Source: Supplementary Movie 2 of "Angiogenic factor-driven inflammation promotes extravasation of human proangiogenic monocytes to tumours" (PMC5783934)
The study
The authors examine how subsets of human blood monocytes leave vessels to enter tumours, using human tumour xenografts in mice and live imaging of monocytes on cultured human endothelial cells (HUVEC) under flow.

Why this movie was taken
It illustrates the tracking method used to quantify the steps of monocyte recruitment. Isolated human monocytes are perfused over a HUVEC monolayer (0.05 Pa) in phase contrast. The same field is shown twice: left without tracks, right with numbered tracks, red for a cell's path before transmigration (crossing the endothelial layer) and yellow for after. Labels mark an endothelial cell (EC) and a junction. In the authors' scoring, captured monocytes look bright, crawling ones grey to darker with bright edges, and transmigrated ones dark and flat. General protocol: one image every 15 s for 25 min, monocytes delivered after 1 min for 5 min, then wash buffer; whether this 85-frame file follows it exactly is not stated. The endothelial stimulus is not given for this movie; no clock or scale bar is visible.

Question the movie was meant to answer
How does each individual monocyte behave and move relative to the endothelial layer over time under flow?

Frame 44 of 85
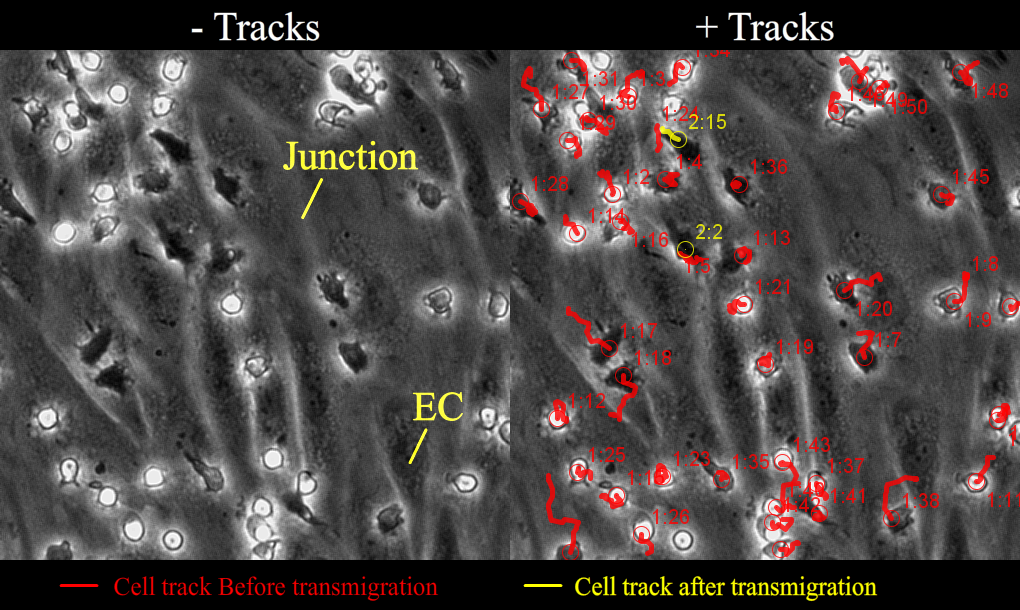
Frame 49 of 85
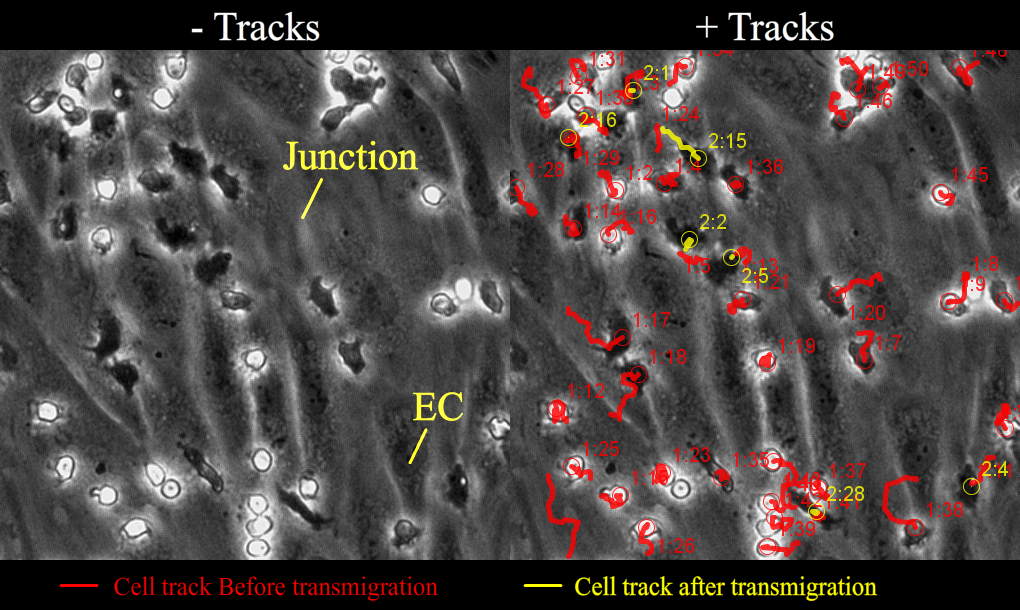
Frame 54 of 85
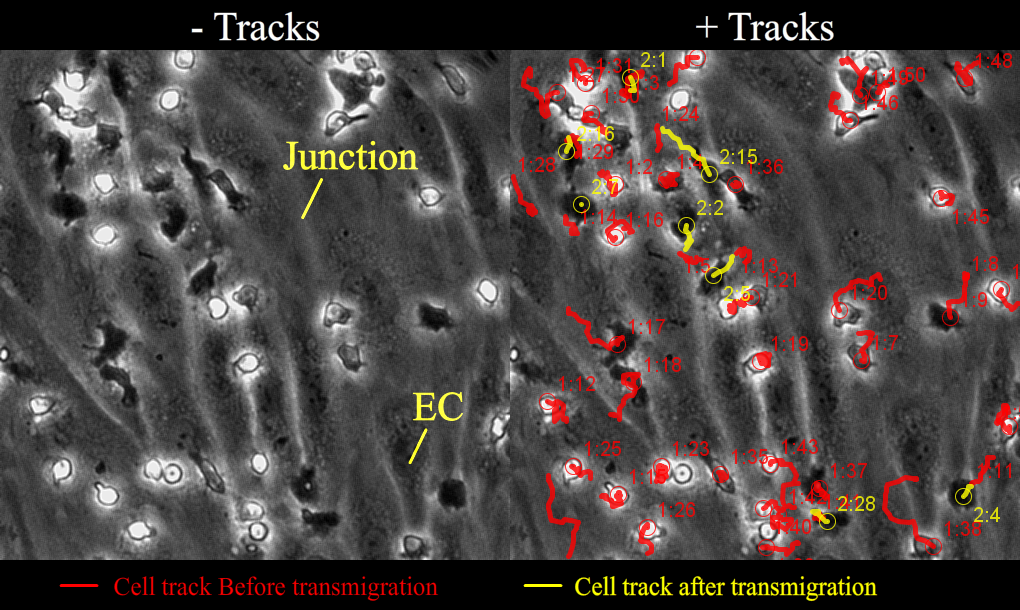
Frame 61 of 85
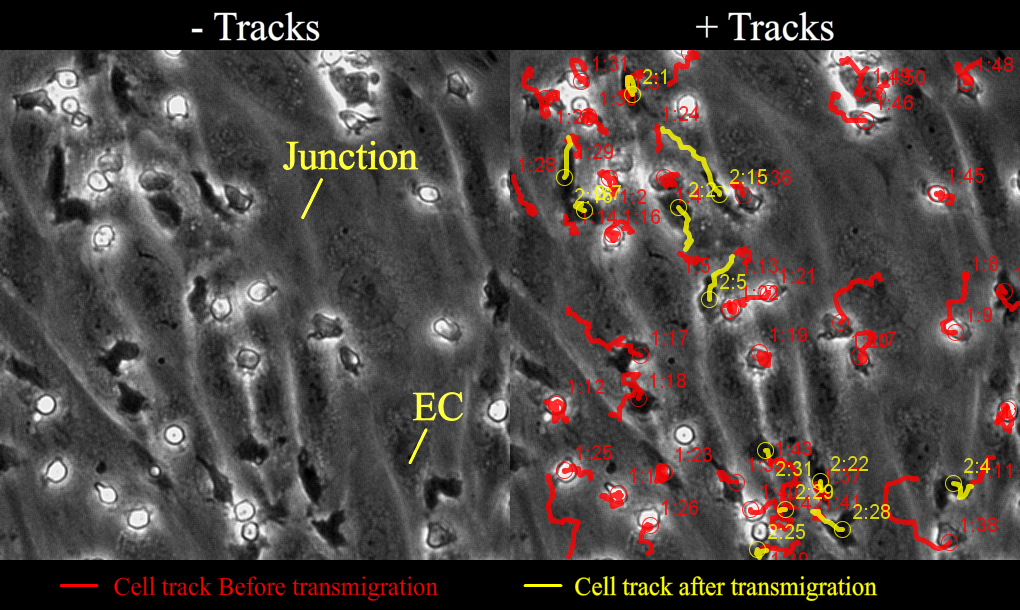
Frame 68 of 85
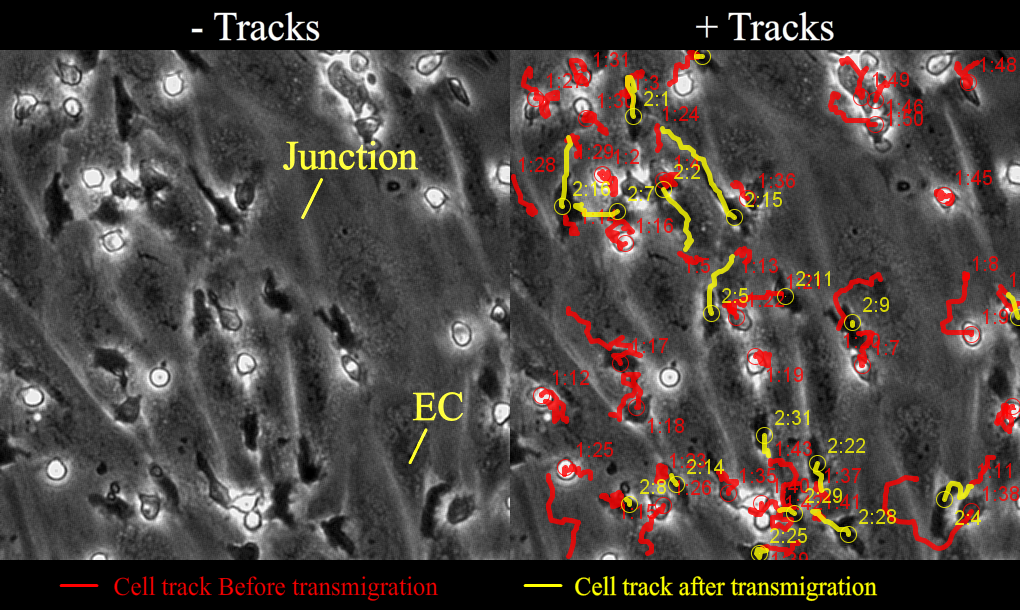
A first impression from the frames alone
The farthest-travelling crossed monocytes move opposite to the inferred flow. The four longest post-crossing paths run the same general way, parallel to the endothelial long axis. Untracked round cells that probably roll with the flow move the other way. 2:31 goes with the rollers, and 2:2 reverses, so this is a bias and not a rule. A cell beneath the sheet should be shielded from shear, so a persistent upstream bias would need a cue: endothelial or matrix alignment, a gradient beneath the sheet, or polarity kept from surface crawling. Upstream crawling on ICAM-1 is known for some leukocytes above the endothelium. Its persistence beneath the sheet would be less expected. The sample is small and the flow direction is inferred.

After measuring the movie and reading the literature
No reliable upstream bias among crossed monocytes
In one movie, the five monocytes that travelled farthest after crossing the endothelium all headed against the apparent flow, but of all 26 crossed cells only 15 went that way and 11 went the other, so an upstream preference is not established.

The decisive tests cannot be run here: flow direction is not recorded, there is one tracked field, and in it the endothelium runs nearly parallel to flow. The claim can only be checked for consistency.

After crossing, the monocytes that travel farthest do move the same way. Redrawn from the authors' markers, 2:15, 2:1, 2:5 and 2:16 run 86-169 px, all down-screen, and a fifth track at the right edge joins them: 5 of 5 longer than 60 px. Passing streaks are vertical, and two unspread round cells creep up-screen, with a probable third. Flow is therefore probably upward, though two automatic attempts at its sign were indecisive. Drift is negligible.

The step to an upstream bias does not hold. Of 26 crossed tracks, 15 go down and 11 up (p=0.56; mean displacement p=0.29). Without the five longest, 10 of 21 go down. Three of the five began so near the top that their mirror images would leave the frame or just reach its edge. Edge-safe steps and the first ten frames lean down without significance (p=0.17, 0.19). Against this reading, the other two long tracks had room both ways and still went down, and automatic tracking also leans down, with p from 0.28 to 0.02 depending on threshold. A weak bias is possible but not established. Pre-crossing tracks offer little bias to inherit (24 down, 20 up of 52).

Alignment with the endothelial grain is only partly supported. Dark-object shapes lie close to the endothelial axis in three of four movies, including Movie 1, where streaks are vertical, the endothelium lies at 79 degrees and the shapes at 67; Movie 3 is 21 degrees off. Displacements match the axis in only two of four, main and Movie 4, and fail in Movies 1 and 3. Guidance as a cause is untested. Movie 4's tracks are one-sided (19 down, 4 up), but its flow sign is unknown.

In what I read, the paper reports no direction relative to flow: its index is a straightness ratio ending at transmigration (Fig. 5d), and Supplementary Fig. 6 has no flow arrow. Figs. 3 and 4 were not opened. The nearest paper opened shows T cells crawling upstream on HUVEC, with tracking stopped at crossing (PMC6527389); neutrophils beneath HUVEC move randomly under flow (PMC8167051).

Verdict: the tracks are real; the bias is not established, and few cells, selection and a small frame explain it best.

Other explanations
1. A weak real upstream bias after crossing (about 20%). For: T cells on TNF-treated HUVEC start upstream, and upstream crawlers transmigrate faster (PMC6527389); the leaning listed above. Against: 15 of 26 only; pre-crossing tracks are 24 down, 20 up, 8 near zero of 52, mean dy +6.2, p=0.17, so little bias to inherit.
2. Dispersal from crowded capture clusters (about 15%). For: start y against dy, rho -0.31 (p=0.12) for 26 crossed and -0.29 (p=0.035) for 52 pre-crossing tracks. Against: edge truncation predicts the same correlation.
3. Chemical or matrix gradient beneath the sheet (under 5%): untested.
4. Drift is excluded. A wrong flow sign is possible, as it rests on 2-3 slow round cells; the long tracks would then be downstream.

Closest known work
Nearest opened: PMC6527389 (passages): CD4 T cells on TNF-treated HUVEC first crawl upstream, then become random; upstream migrators transmigrate faster. Same: leukocyte direction versus flow on HUVEC. Differs: T cells, and tracking stopped at crossing.
PMC8167051 (passages): neutrophils beneath HUVEC under flow turn often and move randomly with low net displacement. Same: crossed cells beneath HUVEC under flow. Differs: neutrophils, focal adhesions as obstacles, no upstream bias.
PMC5810271 (opening seen; opened in a check, no keyword matched): endothelial focal adhesions and T-cell crawling beneath endothelium; direction relative to flow not checked.
PMC10503216 and PMC10651737 (search results only): neutrophil crawling against flow and ICAM-2; review of upstream migration.
Left as new: nothing established. Direction of monocytes relative to flow after crossing was not measured in the passages I opened, and this movie does not settle it.

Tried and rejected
Blind displacement histogram and constant-velocity triplets for the flow sign: too many false pairings. Straight-run detector: 3 up, 2 down, not decisive. Local re-tracking of the long-lived round cell locked onto a neighbour, so its path rests on checks. First dark-cell shape measurement was contaminated by dark endothelial features; the masked version has zero objects in empty frames. Flow sign in Movies 1, 3 and 4 could not be recovered by eye. My first title, that crossed cells follow the endothelial grain and not flow, was withdrawn: displacement axes do not support it in Movies 1 and 3.

